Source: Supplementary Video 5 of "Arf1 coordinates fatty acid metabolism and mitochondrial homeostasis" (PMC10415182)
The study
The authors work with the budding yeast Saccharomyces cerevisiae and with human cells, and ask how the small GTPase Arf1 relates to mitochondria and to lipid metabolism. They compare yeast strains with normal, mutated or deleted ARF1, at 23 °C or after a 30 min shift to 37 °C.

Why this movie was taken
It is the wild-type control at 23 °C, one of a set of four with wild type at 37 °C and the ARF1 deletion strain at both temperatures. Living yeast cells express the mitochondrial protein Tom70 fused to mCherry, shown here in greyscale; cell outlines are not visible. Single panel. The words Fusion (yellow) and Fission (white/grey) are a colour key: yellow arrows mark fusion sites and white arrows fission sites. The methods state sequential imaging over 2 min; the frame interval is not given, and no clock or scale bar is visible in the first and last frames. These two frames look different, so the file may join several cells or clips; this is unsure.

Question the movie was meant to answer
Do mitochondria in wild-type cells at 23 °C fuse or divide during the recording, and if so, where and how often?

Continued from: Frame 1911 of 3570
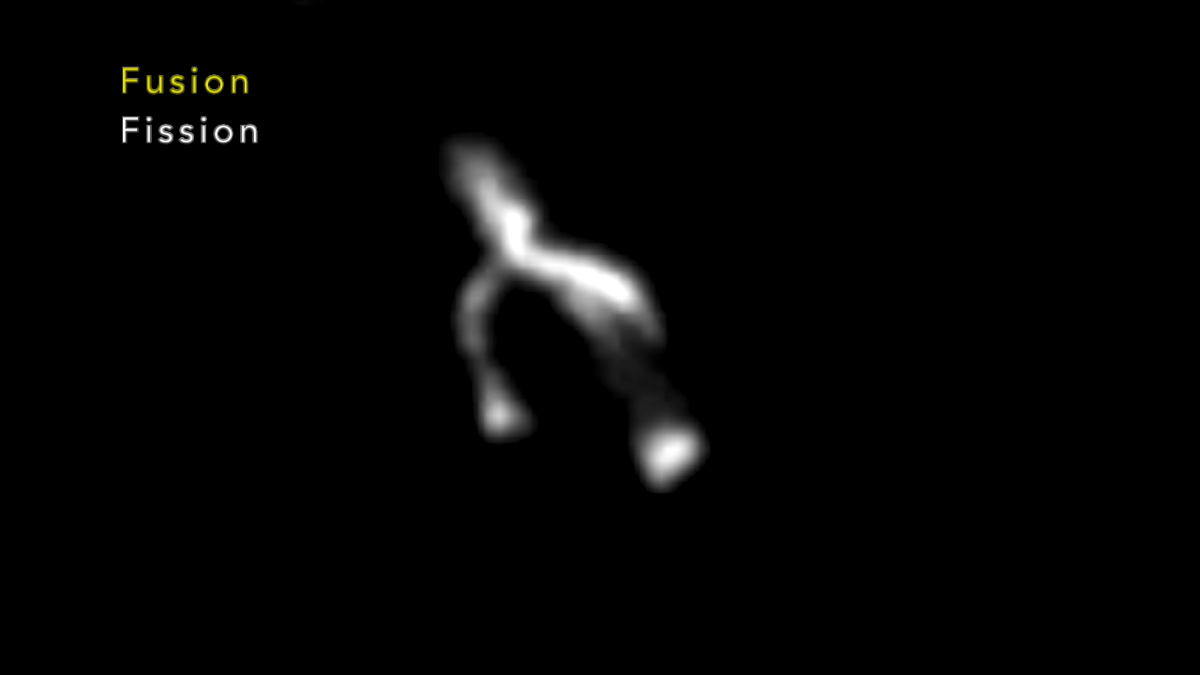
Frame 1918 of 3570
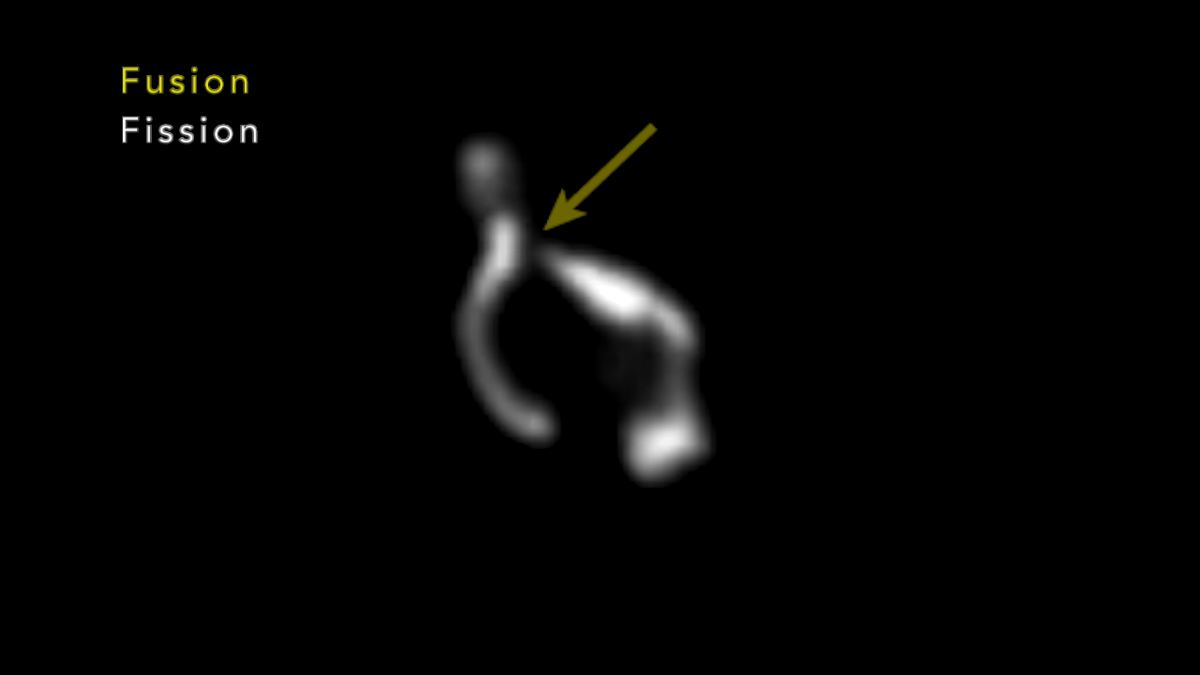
The second network has not come apart: the recording almost certainly restarts, showing the same mitochondria in their earlier state. In one abrupt step the tubule's bridge to the compact mitochondrion is whole again, while its tapered tip loses the junction with the curved tubule. Two opposite changes at once, together matching the clip's opening layout, point to a replay, so neither is a new event. The fusion marker now points at the gap beside the tapered tip, so the authors also score as fusion the junction I called probable but unmarked. It is still open here.

Comparing start with end, the curved tubule begins even in width, so its later narrowing and swollen end develop during the clip. A dim haze already lies inside the intact bridge, which favours the side branch being existing material that comes into focus rather than a new branch. The possible bypass around the cut therefore stays open. The dim mitochondrion beyond the junction starts weakly linked to the curved tubule, drew clear of it in mid-clip and ended continuous, so its late joining could be a real reunion or a tubule returning to focus.

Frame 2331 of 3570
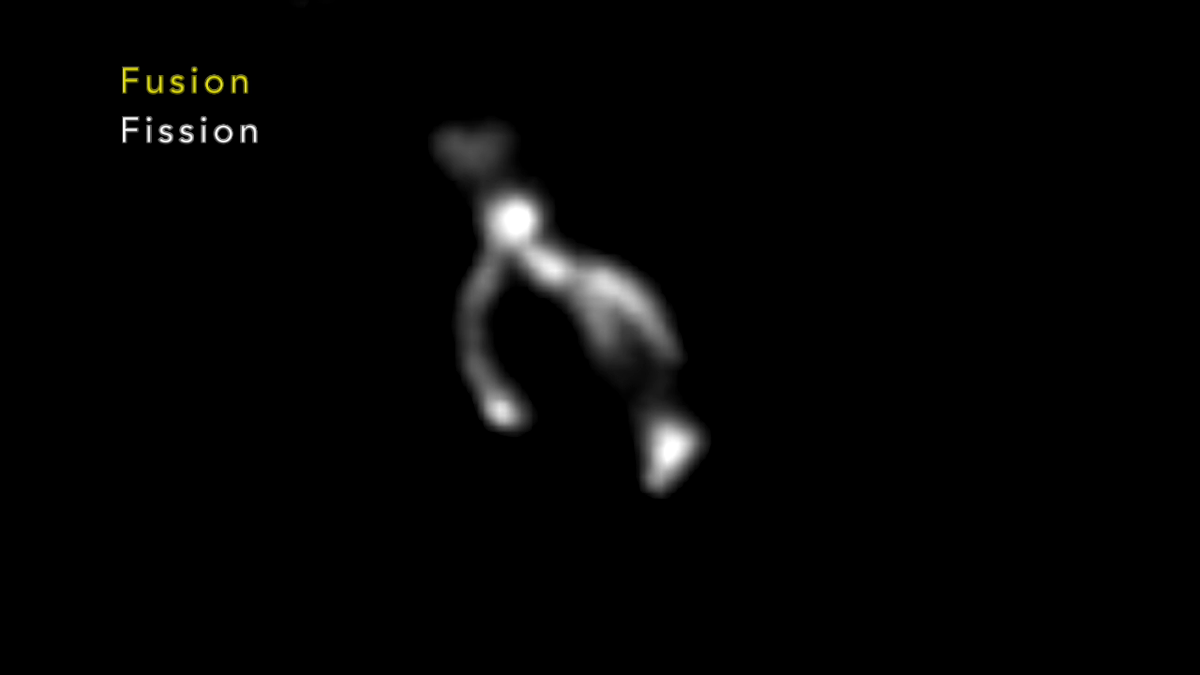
The second network fuses before it divides: the tapered tip reaches the curved tubule at the marked site early on, and the bridge to the compact mitochondrion breaks only much later. The same fission is replayed here, so this network's tally is one marked fusion and one marked fission. Their wide spacing differs from the first network, where the cut and the junction appeared together, and one chosen example cannot show that fusion triggers fission.

The new junction persists while both tubules shift, but its neck thins at times, so tight tethering is not fully excluded. Tom70 signal then gathers into a round spot there, probably from local swelling or a tubule turning end-on.

The curved tubule's free end first extends toward the compact mitochondrion, then withdraws without joining it.

The side branch becomes distinct only after the cut, from a bulge already on the tubule. That makes my case for pre-existing material coming into focus less secure; outgrowth remains possible.

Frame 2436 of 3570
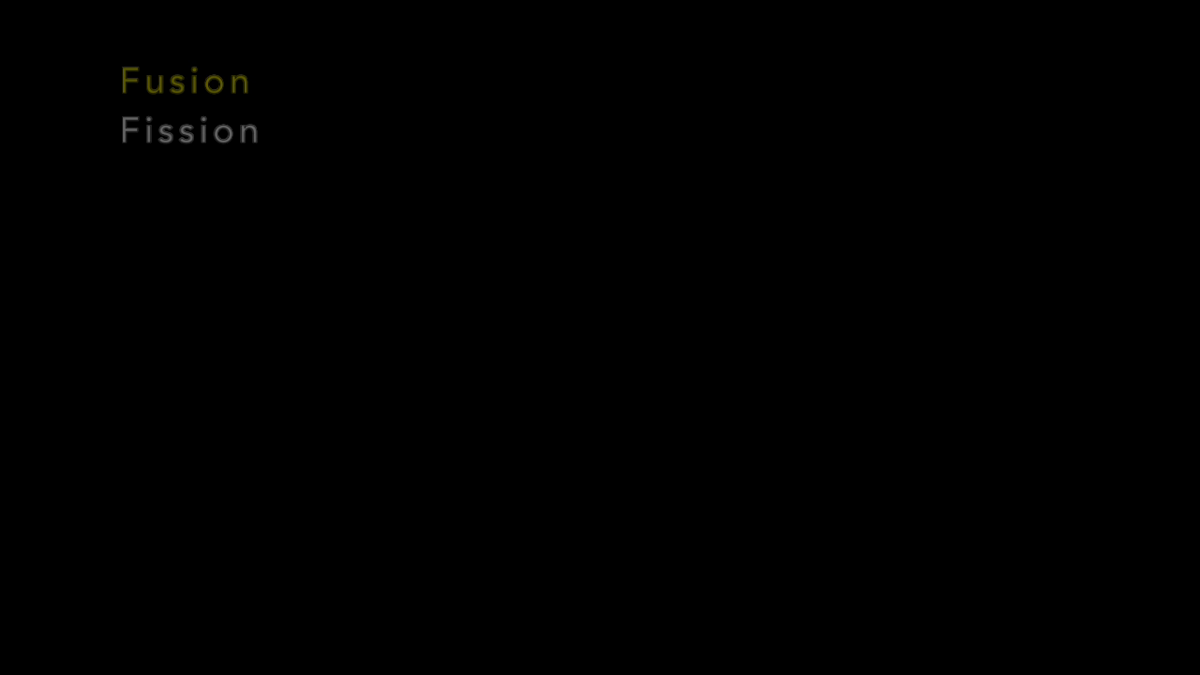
The second network settles into its post-fission layout: the tubule's tapered end stays apart from the compact mitochondrion, and the fusion junction at the other end holds. The round Tom70 spot at that junction soon becomes oblong, which favours a tubule tilting out of an end-on view over lasting swelling.

The tubule beside the junction looks beaded, smooth, then beaded and smooth again. The curved tubule's swollen free end likewise varies in brightness and shape without pinching off. These reversible changes, probably from bending, focus shifts or membrane fluctuation, weaken my earlier suggestion of an early constriction there; narrowing alone does not show commitment to Dnm1-driven division.

The side branch does not lengthen, so continued outgrowth gains no support. Dim haze still reaches toward the compact mitochondrion, leaving a hidden link possible.

The blackness is again a fade-out, as the colour key dims too. Without replays, the two networks total two marked fusions and two marked fissions.

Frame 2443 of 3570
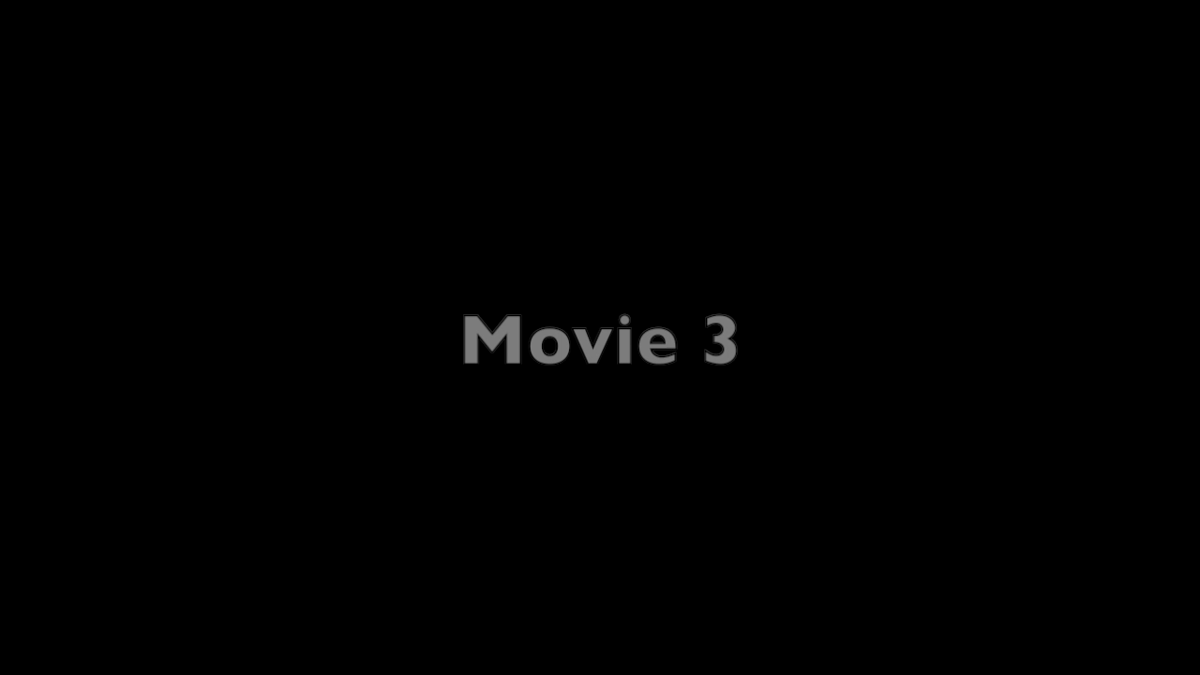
No mitochondria are shown here, so the interval adds nothing on fusion or fission. A "Movie 3" title card replaces the second clip, whose network ended with its fusion junction intact and its cut still open; the tally stays at two marked fusions and two marked fissions.

A third network, probably from another wild-type cell at 23 °C, can test what the first two leave unsettled. In the first, the cut and the new junction appeared together; in the second, fusion came long before fission. Known from other work, yeast fusion and fission use separate machineries, Fzo1 and Mgm1 against Dnm1, so neither event strictly requires the other first. In HeLa and mouse cells, both fusion followed by fission and fission followed by fusion were recorded [PMC3359327]. A third arrangement here would argue further against a fixed sequence, whereas fusion well before fission would remain only suggestive.

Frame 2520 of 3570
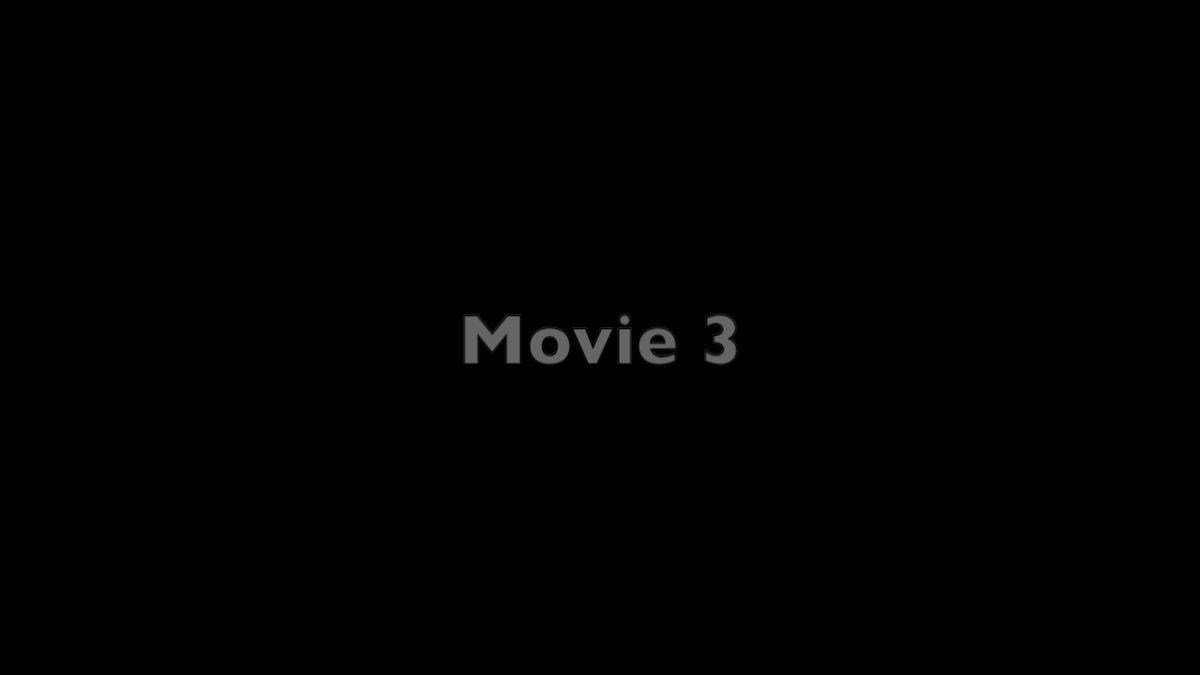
No mitochondria are shown in this interval: the "Movie 3" title card brightens and then dims, so Tom70 reports nothing about fusion or fission. The tally stays at two marked fusions and two marked fissions across two networks, with replays excluded.

The third network will probably be shown twice, as the first two were, so its opening layout will matter for telling a replay from a real rejoining or separation. A real fusion should show tubule ends approaching, closing their gap and then moving together. A real fission should show a continuous tubule parting into ends that stay apart.

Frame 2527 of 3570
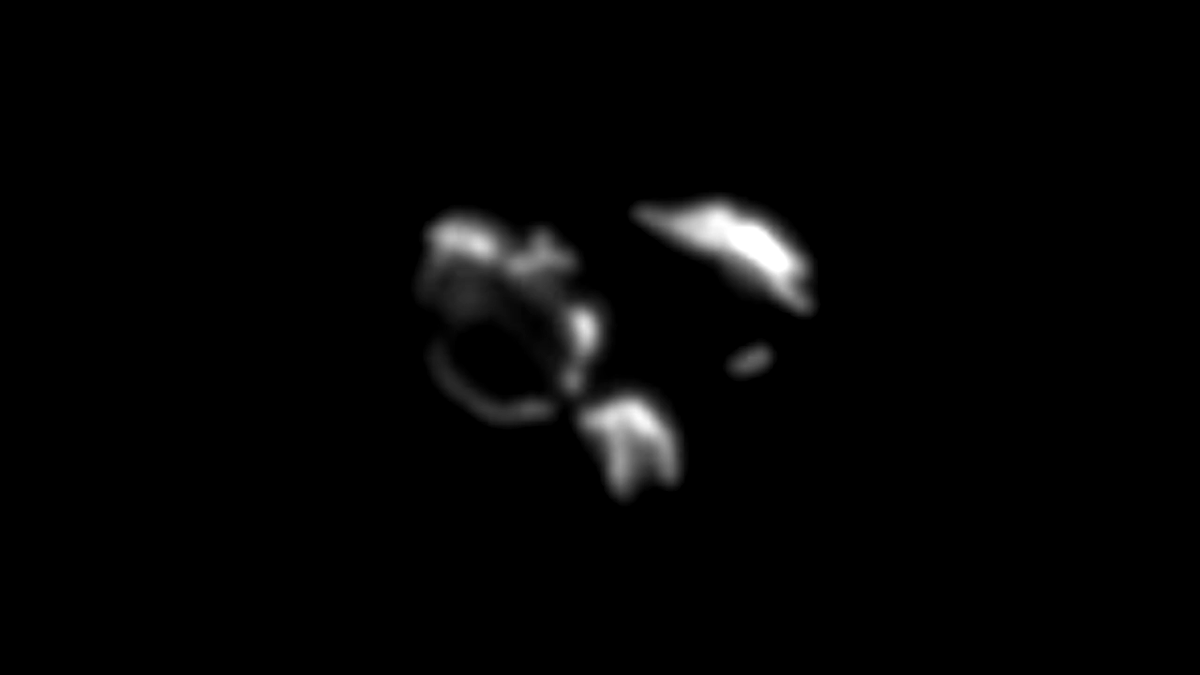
The third network, probably in another wild-type cell, starts more broken up than the first two: several mitochondria lie around a dark interior, perhaps a vacuole, with a thin tubule curving along one side, probably beneath the cortex. Dim Tom70 signal between some pieces suggests links running out of focus, so the network may be more connected than it looks.

Three ends nearly converge at one place: the thin tubule, a small bead joined by a narrow neck to a brighter mitochondrion, and the corner of a two-pronged mitochondrion outside the ring. Such close ends could let Fzo1 tether and fuse them, but they could equally be products of a recent cut. The bead's neck is a possible fission site, though earlier beading here proved reversible.

The two-pronged mitochondrion could lie in a bud and the large bright one in a neighbouring cell, both guesses without outlines. No event is marked, so the tally is unchanged.

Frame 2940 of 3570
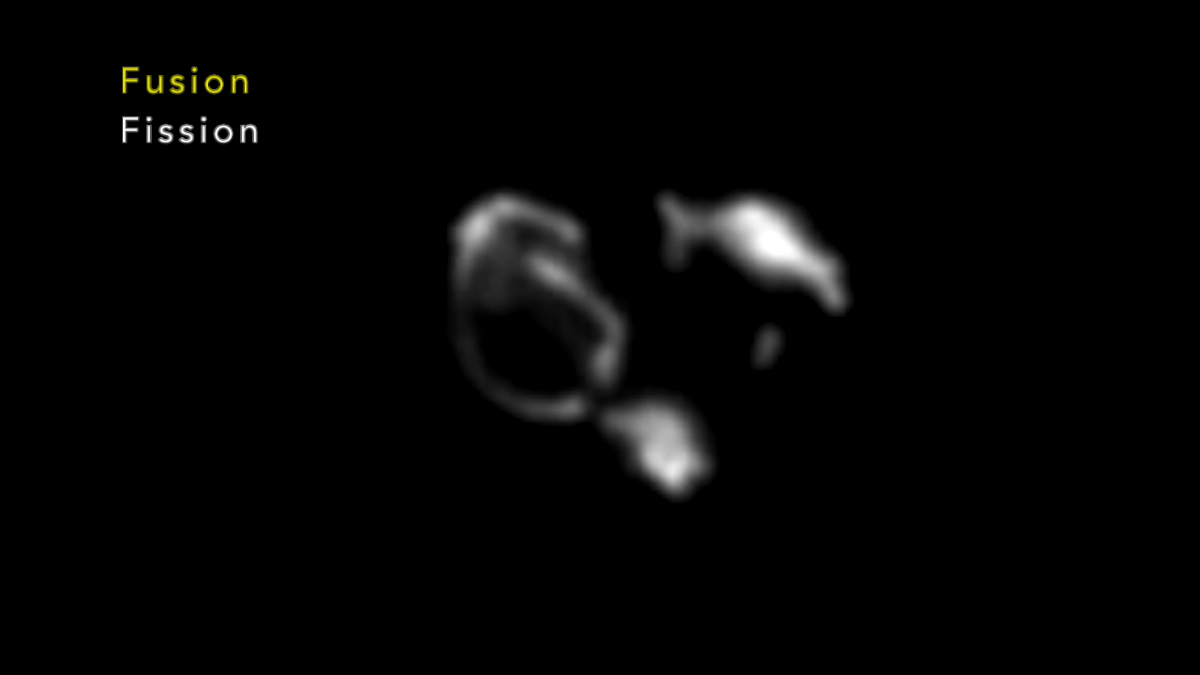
The third network fuses and then divides, but its cut does not last. The thin cortical tubule first closes its gap with the faint extension of the bright corner mitochondrion, at the site marked as fusion. Dim Tom70 signal then stays continuous there as both shift, weakest around the time of the cut, favouring a real junction.

Later the arm on the corner's other side dims at its base and parts at the marked fission site, while the corner mitochondrion swings upright, away from it. By the end the gap has filled and the arm looks continuous again. Rapid re-fusion, possible while the ends remain close, or a segment dipping out of focus could explain this. The authors' count becomes three of each, but this fission is the least secure.

The bead's neck smooths into a continuous tubule, so it was not a committed fission site. At the three-way convergence, this inner tubule's end then meets the cortical tubule and they look joined for about five successive images before a gap reopens. No marker scores this, so it may be brief contact or a short-lived fusion; the mitochondrion outside the ring stays apart. The inner tubule's upper part later brightens along a track already dimly visible, so it probably comes into focus rather than growing. The bright neighbouring mitochondrion puts out a forked projection, probably pulled along actin.

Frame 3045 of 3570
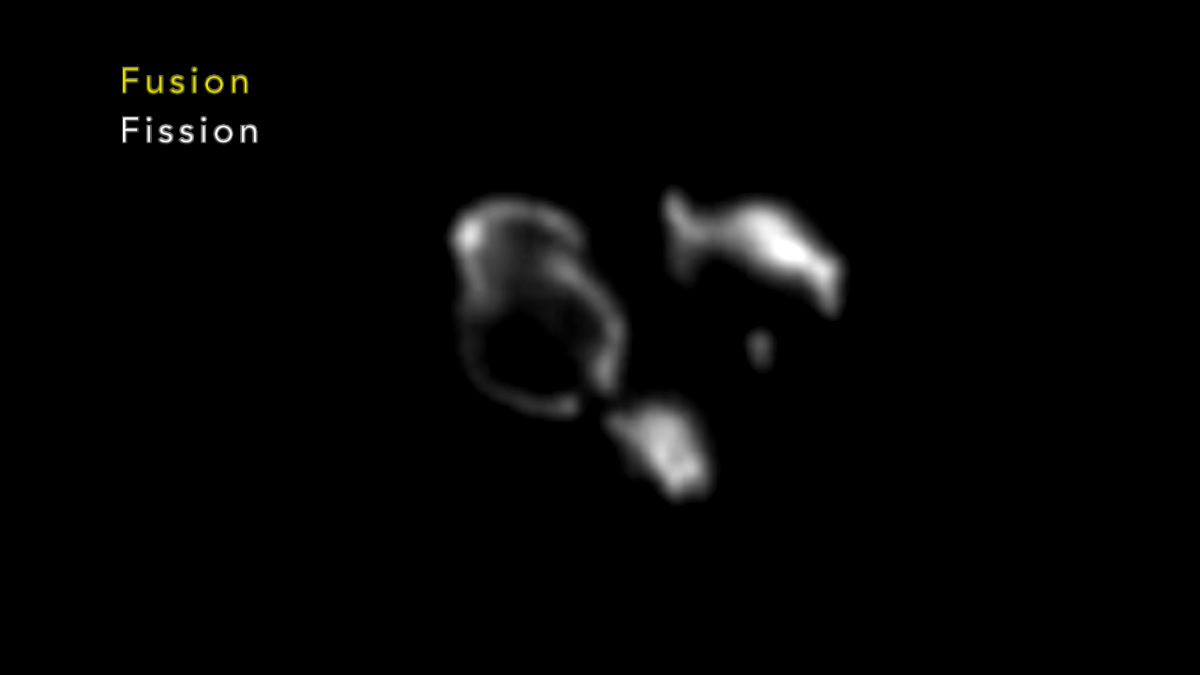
The third network keeps its arm attached to the bright corner, so the marked fission has left no lasting gap. The arm stays continuous through repeated small shifts, which makes rapid re-fusion or a segment briefly out of focus more likely than a stable cut.

On the corner's other side, the fusion junction also holds. The corner's extension thickens and bends inward by the end, and the cortical tubule below it is faint, but the Tom70 signal linking them is no weaker than soon after they joined. At the three-way convergence the cortical tubule's far end again comes nearly into contact with the inner tubule, then draws back to leave a clear gap. Repeated approach and withdrawal without a lasting junction suggests contact alone does not commit these ends to stable fusion.

The inner tubule's upper end comes close to the arm's tip, but contact is unresolved. A small, separate mitochondrion pivots in place without joining its neighbours, consistent with a loose fragment or a tubule crossing focus. No new event is marked.

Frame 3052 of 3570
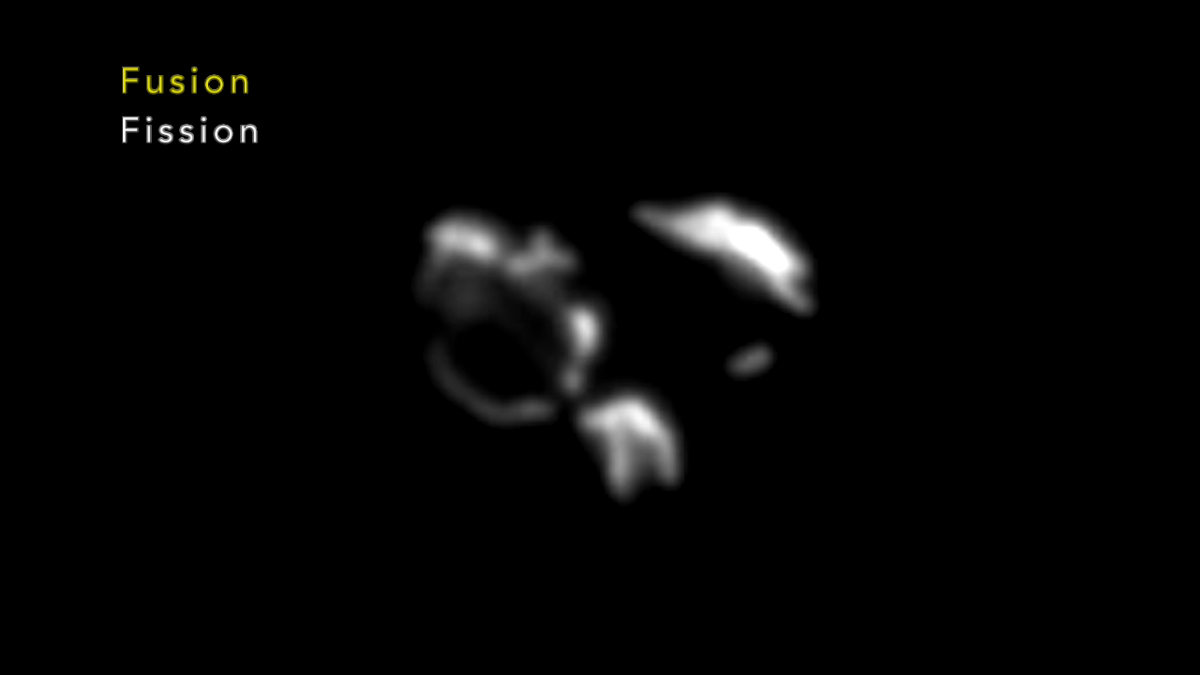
The third network has not abruptly rearranged: the recording almost certainly restarts, showing its opening layout again. In one frame step, the smooth inner tubule regains its bright segment, narrow neck and bead, the outer mitochondrion regains its two prongs, and the large bright one loses its forked projection. Real remodelling would not reverse so many separate structures at once, so the authors' tally stays at three fusions and three fissions.

Comparing start with end, a gap again separates the cortical tubule from the corner mitochondrion's faint extension, where dim Tom70 signal linked them at the end. That supports a net fusion, though the weak link leaves focus a concern. The arm begins as a forked piece beside the corner with a narrow, dim link, and ends continuous with it, so the marked fission leaves no net separation.

The three converging ends start and finish close but unjoined, so the brief meeting of two of them earlier in the clip left no lasting connection.

